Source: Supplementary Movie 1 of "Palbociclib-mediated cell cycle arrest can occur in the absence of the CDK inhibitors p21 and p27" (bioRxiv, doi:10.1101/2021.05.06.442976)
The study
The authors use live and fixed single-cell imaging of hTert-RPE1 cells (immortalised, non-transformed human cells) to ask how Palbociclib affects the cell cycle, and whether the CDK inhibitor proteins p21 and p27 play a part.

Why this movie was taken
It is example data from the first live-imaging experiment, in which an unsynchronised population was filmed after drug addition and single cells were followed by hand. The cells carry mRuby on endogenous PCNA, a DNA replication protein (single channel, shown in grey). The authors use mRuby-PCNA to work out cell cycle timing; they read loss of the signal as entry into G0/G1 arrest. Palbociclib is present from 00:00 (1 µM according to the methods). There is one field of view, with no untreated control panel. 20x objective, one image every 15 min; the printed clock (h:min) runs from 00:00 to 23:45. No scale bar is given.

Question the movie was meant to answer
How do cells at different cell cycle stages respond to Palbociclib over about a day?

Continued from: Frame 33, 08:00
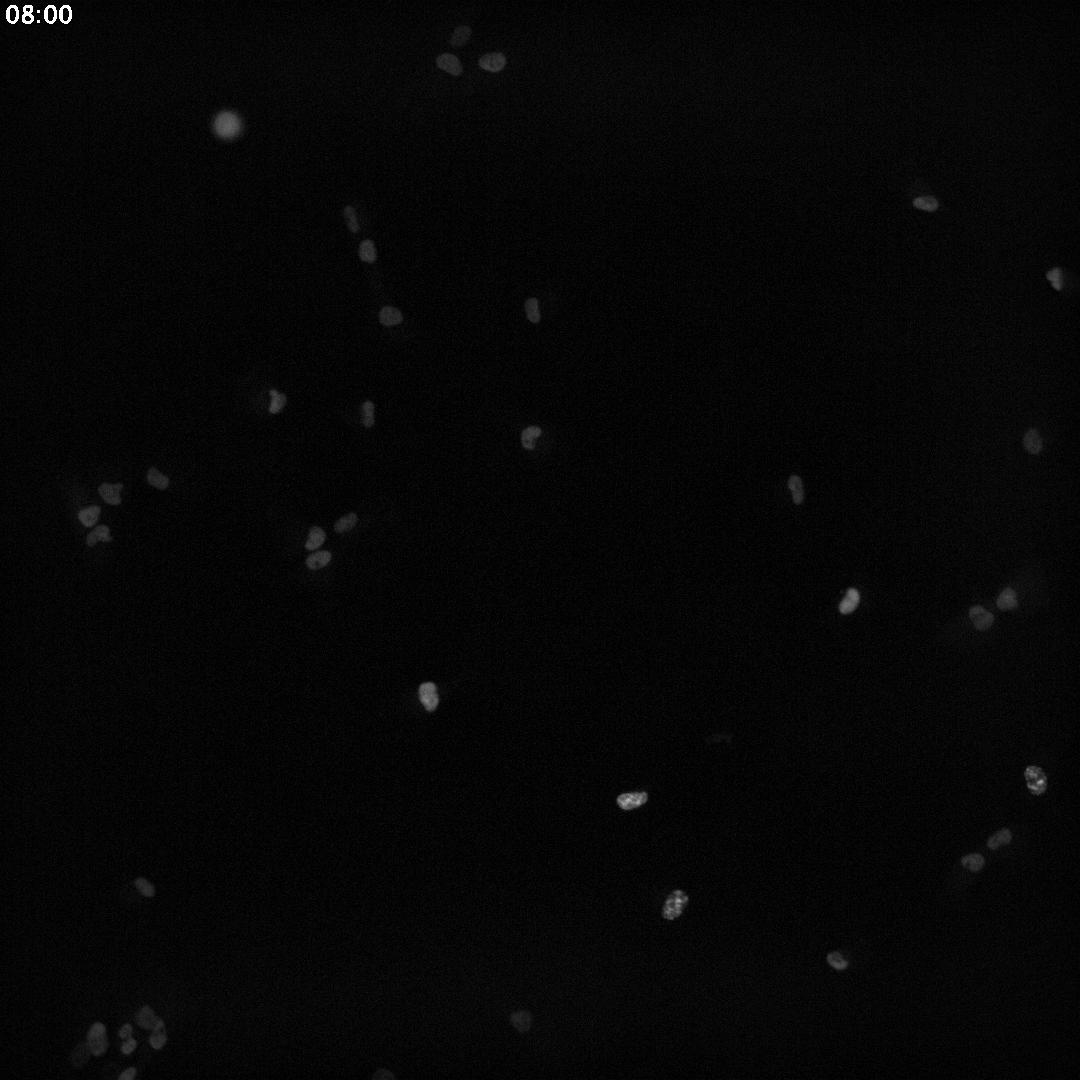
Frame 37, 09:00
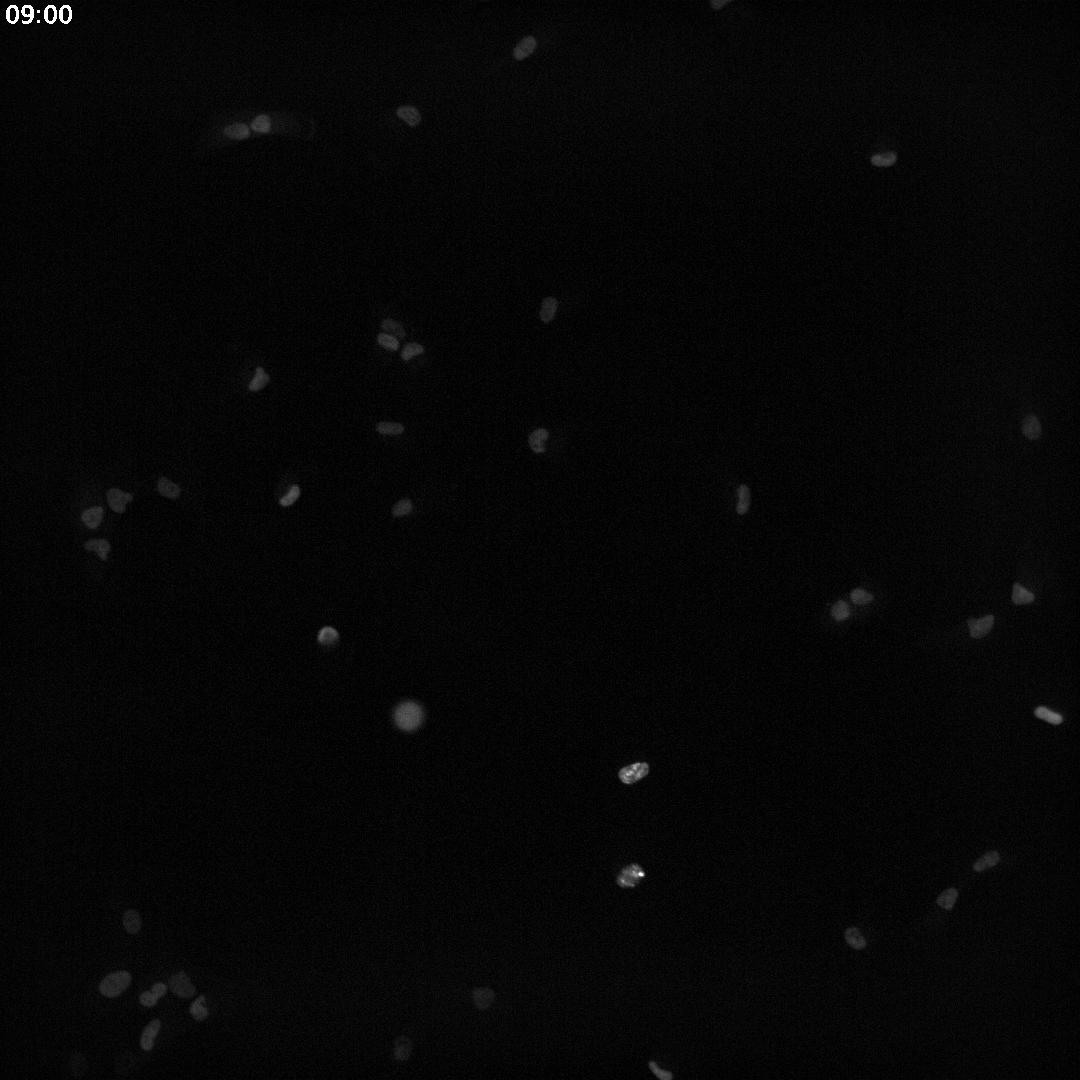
The cells that had committed by the time Palbociclib took hold are emptying out of S and G2, with no visible replacement from the new G1 cells. The upper-left cell splits by 08:15 and its daughters now concentrate PCNA in two nuclei within a spread cytoplasm. The bright right-hand cell releases PCNA through a tapered body at 08:15, rounds up and has divided by 08:45. The bright lower-central nucleus, already indented two hours ago, folds further into a bean shape from 08:15, before its PCNA spreads through a round cell at 09:00, so nuclear indentation again precedes envelope breakdown, here by hours.

The right-edge nucleus loses its foci between 08:30 and 09:00, probably entering G2. Only two clearly replicating nuclei remain; one now has a dominant bright focus, suggesting late S.

No daughter gains foci, strengthening the case for a block at S entry. The oldest daughters have lost close to half of their total nuclear PCNA, so their dimming is not just flattening. One G1-like cell from the central trio contracts into a compact crescent; mitosis seems unlikely, while transient rounding or early death remain possible.

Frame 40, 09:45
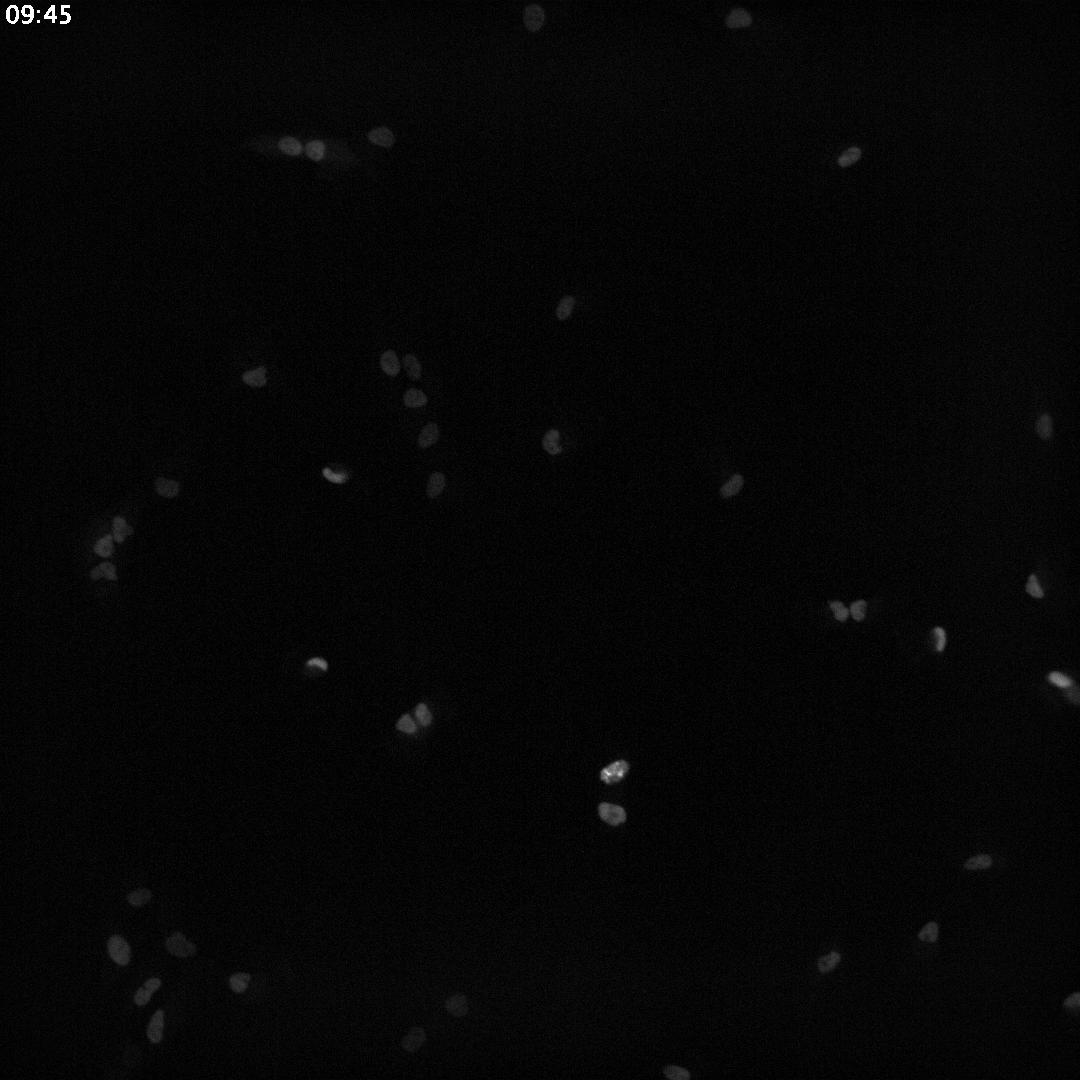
Another committed cell has completed its last steps under Palbociclib. The lower-central mitotic cell splits by 09:15 and has two compact nuclei by 09:45, so anaphase and nuclear reassembly remain normal almost ten hours in. Just to its right, the nucleus with a dominant focus still holds that spot at its rim at 09:15 but is even by 09:30, fitting PCNA unloading from the last replicated DNA and entry into G2. This cell was dim and even at the start and gained PCNA from about 02:00, so it probably ran the whole of S phase, about seven and a half hours, in the drug. Its neighbour above keeps bright foci and is now the only clearly replicating cell; no G1 daughter has joined it.

The compact crescent I flagged at 09:00 persists without fragmenting while the cell moves, and similar crescents appear in other migrating G1-like cells. Early death now looks less likely; migration or local cell rounding probably deforms these nuclei. They look brighter as they compact, so only PCNA summed over the nucleus is a fair guide. By that measure, the oldest daughters hold about half of what they had after division.

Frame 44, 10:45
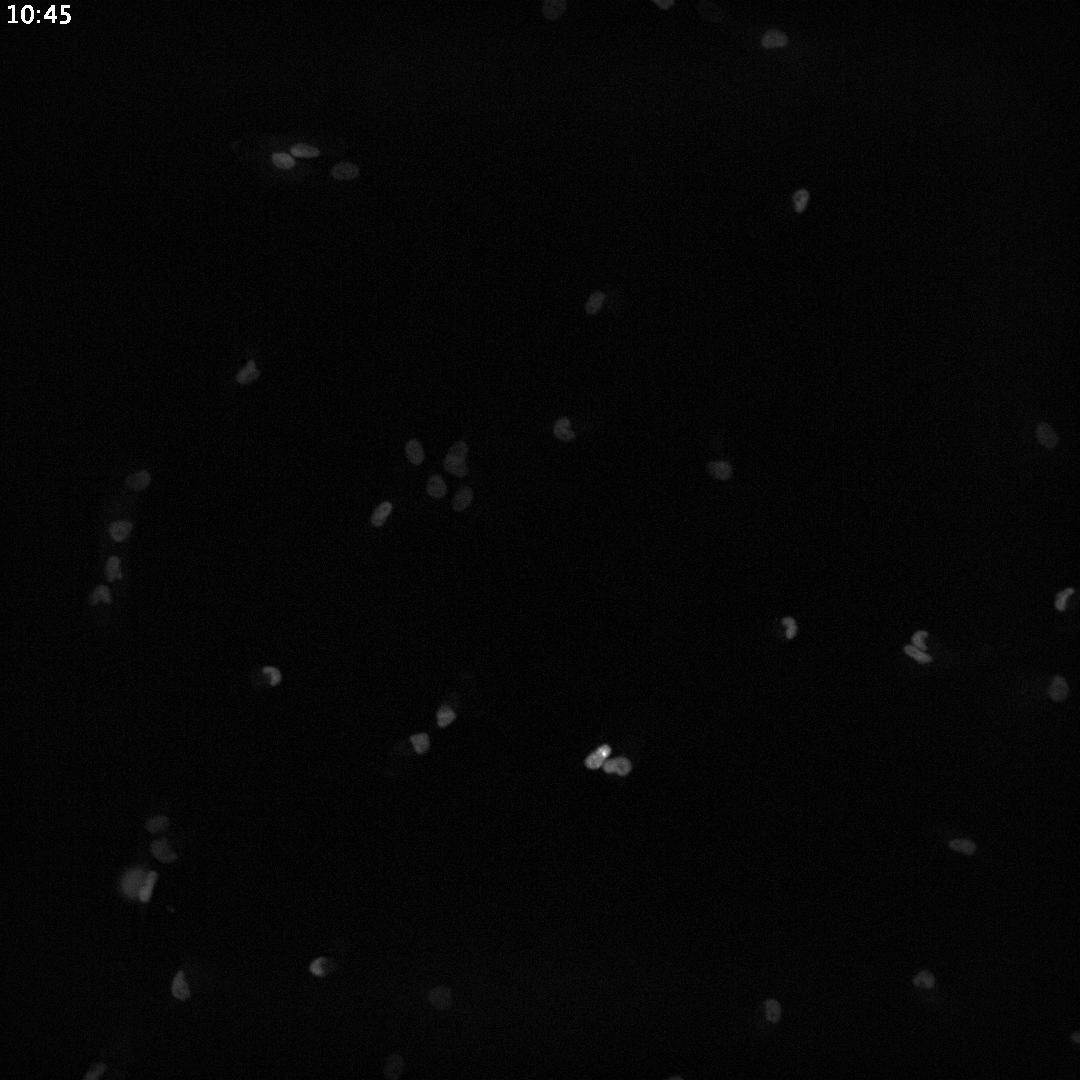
The last committed cells keep leaving S and G2 despite Palbociclib. At bottom left, a bright, even nucleus persists until 10:15; its PCNA fills an elongated cell at 10:30 and a soft round one by 10:45, so CDK1–cyclin B has probably just driven envelope breakdown and rounding. The sharp nucleus against it is a neighbour. If this is the cell that lost its foci around 08:00, its G2 lasted about two and a half hours.

The only clearly replicating nucleus trades many foci for one dominant bright spot by about 10:30, probably completing its latest-copied chromatin. Its G2 neighbour stays even.

No daughter starts replicating, even after more than ten hours in the oldest. In cycling RPE1 cells with this reporter, PCNA rises 8–10 hours after mitosis (PMC5464964); here it has more than halved instead, so a block before S looks increasingly likely. The newest lower-central daughters migrate apart. One crescent nucleus relaxes into an oval, supporting reversible deformation over death. The bright right-edge nucleus probably migrated out rather than losing PCNA.

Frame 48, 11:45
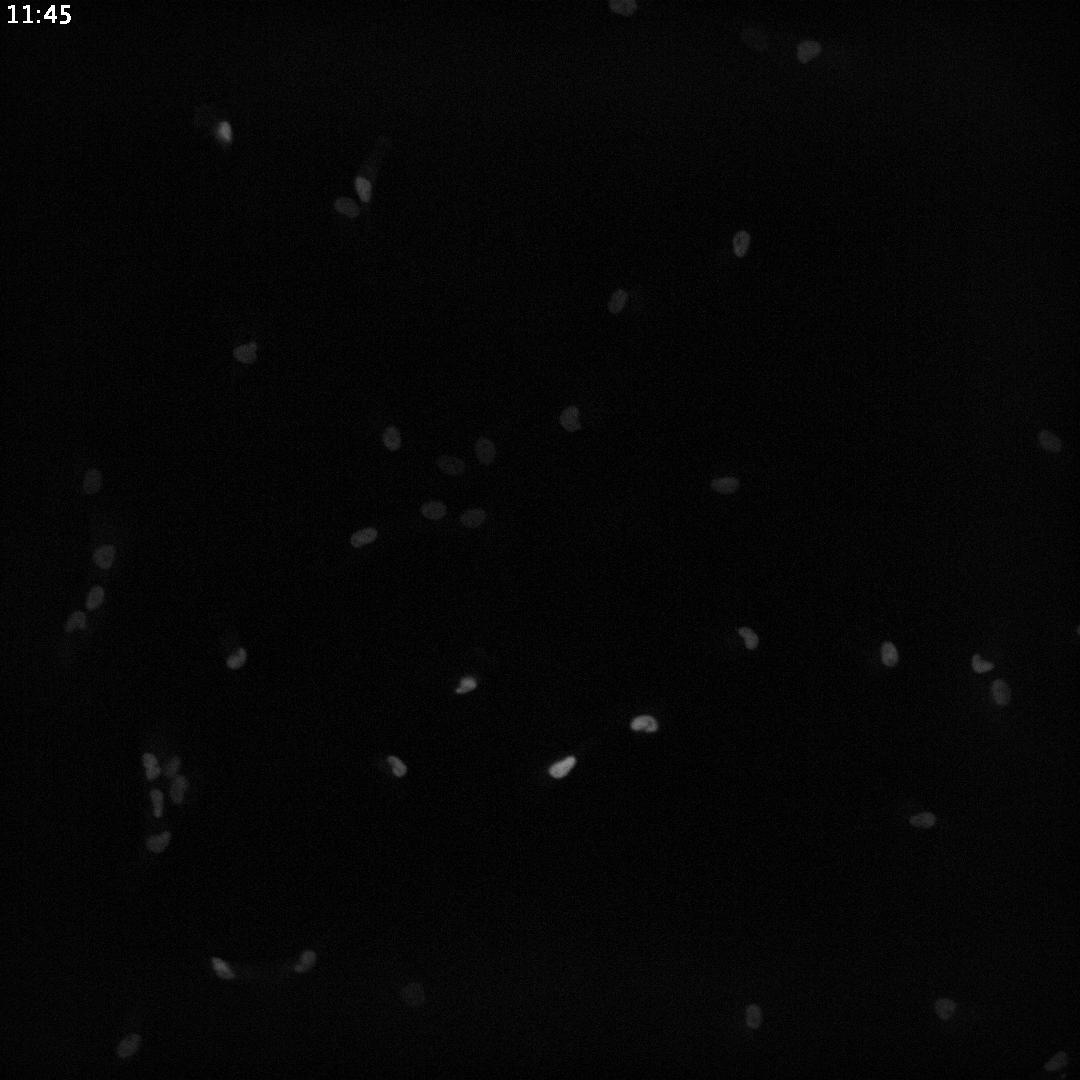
The last clearly replicating cell has finished S phase, so no nucleus in the field now shows obvious PCNA foci. Its dominant spot is gone by 11:00 and its PCNA stays bright and even afterwards, fitting clamp unloading and entry into G2. This cell and its bright, even neighbour migrate apart, probably as the last visible G2 cells; Palbociclib should not stop either from dividing.

The bottom-left mitotic cell is still round at 11:00 but gives way to crowded bodies by 11:15. By 11:45 five nuclei occupy a place that held four cells, so it has added two more G1 daughters.

With the oldest daughters over eleven hours old and none gaining foci, the block before S looks stronger still, though this field has no untreated control. The central cluster disperses, and its overlapping body resolves into two dim nuclei. Total PCNA in the oldest daughters is now about 40% of its early G1 level, still falling steadily. One upper-left sister looks brighter as its nucleus compacts during migration, so brightness alone remains a poor guide to exit.

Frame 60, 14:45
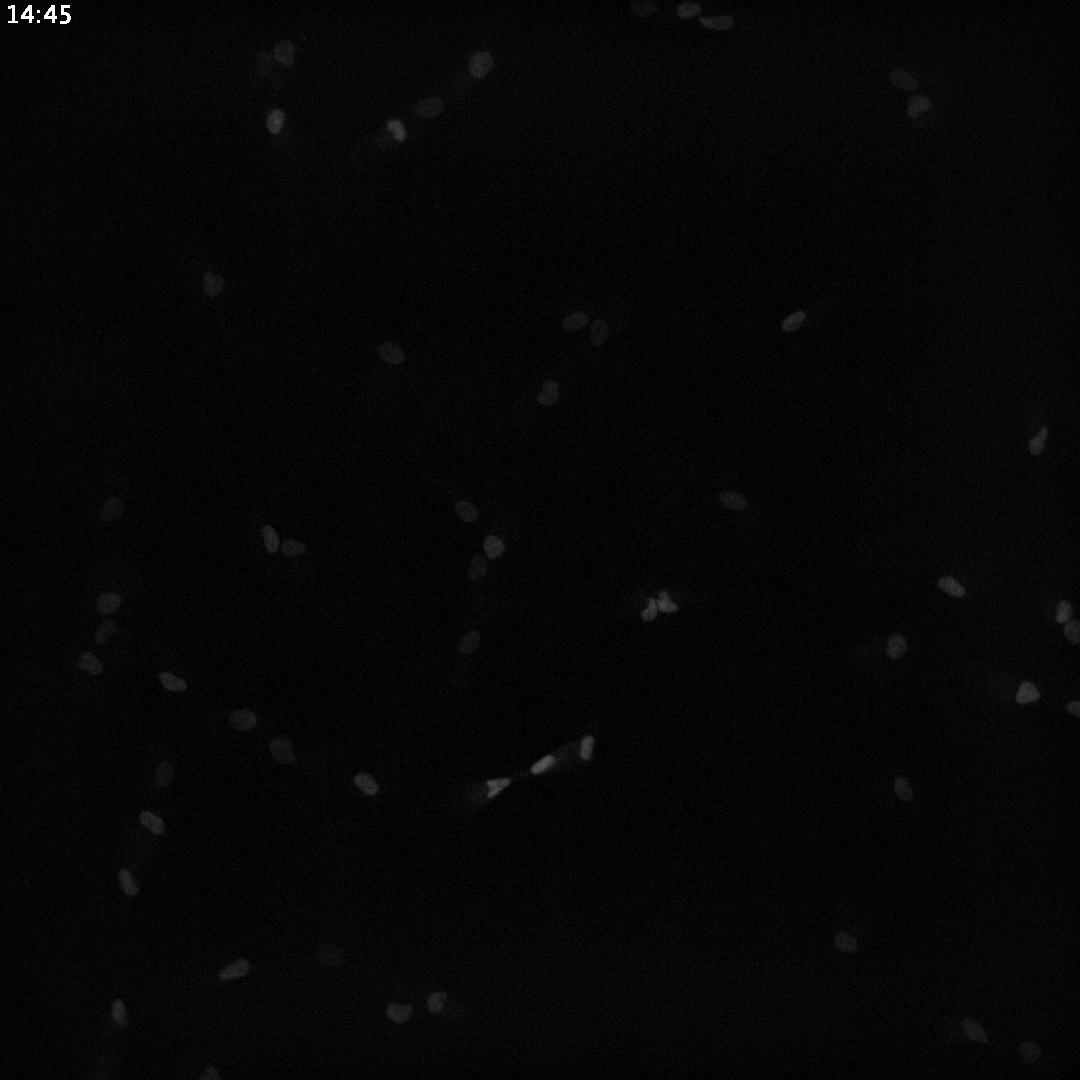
The last two visible G2 cells have divided, so Palbociclib has let the committed cells drain out and this field now looks almost entirely G1- or G0-like. The bright nucleus farther right pinches in by 12:15, fills a round cell at 12:30, is two soft round bodies by 12:45 and two compact nuclei by 13:15. Its brighter neighbour keeps an even nucleus until 13:15, spills PCNA through the cell at 13:30 after envelope breakdown, and has two crowded daughters by 14:15. They divide in the order in which they finished S phase, each after roughly two and a half to three hours in G2.

These daughters have since elongated and begun migrating. They start with about as much PCNA as daughters born ten hours earlier, so the dimness of older daughters follows their time since mitosis, as expected if PCNA falls when Rb keeps E2F off; bleaching would also accumulate with age.

No nucleus shows replication foci, and the oldest daughters are over fourteen hours old, which strengthens the case for a block before S. Their PCNA has fallen by about 70% but is not gone. The lower-central crescent nucleus has rounded out, again favouring reversible deformation over death.

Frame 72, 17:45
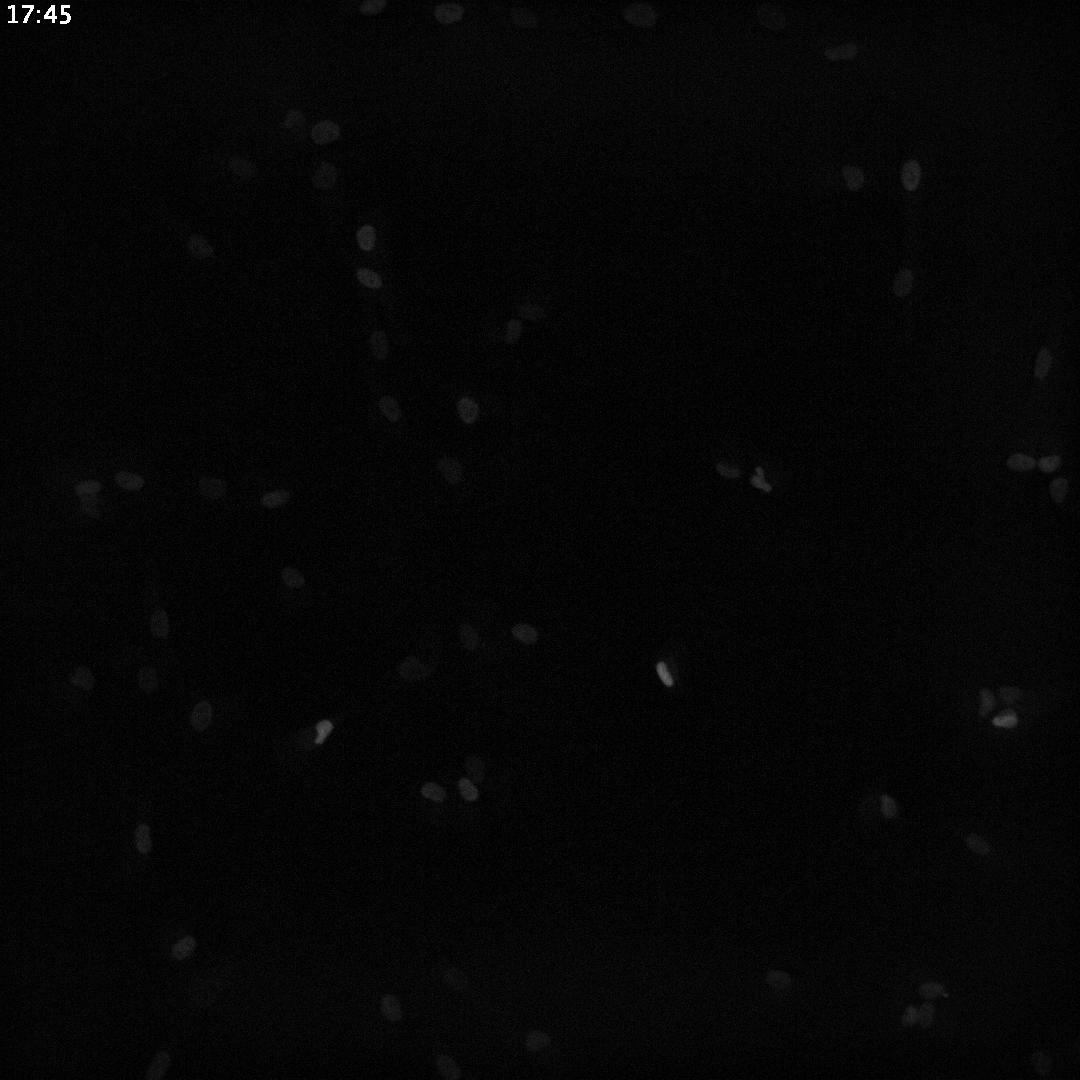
Palbociclib now holds the population between mitosis and S phase: across three hours no cell visibly rounds up or divides, and no nucleus gains replication foci. The oldest daughters are over seventeen hours into G1 without starting S, so slow G1 is an increasingly strained explanation. The small groups at right and lower right look like migrating neighbours converging rather than new births.

PCNA loss, under way since soon after each division, has become obvious: the oldest daughters keep about a fifth to a quarter of their early G1 level, falling with a half-life of roughly six to eight hours. Active Rb probably keeps E2F off, so PCNA is no longer replaced; bleaching may contribute.

One cell at upper right breaks the pattern. It crawled in from the top edge almost PCNA-negative, and from about 15:00–16:00 its total PCNA roughly doubles in an oval nucleus of unchanged size. It may be leaving quiescence despite the drug.

Shape still confounds apparent brightness. Two nuclei side by side at lower centre diverge: one compacts into a bright crescent by 16:45, with its total PCNA almost unchanged, while the other rounds out and dims.

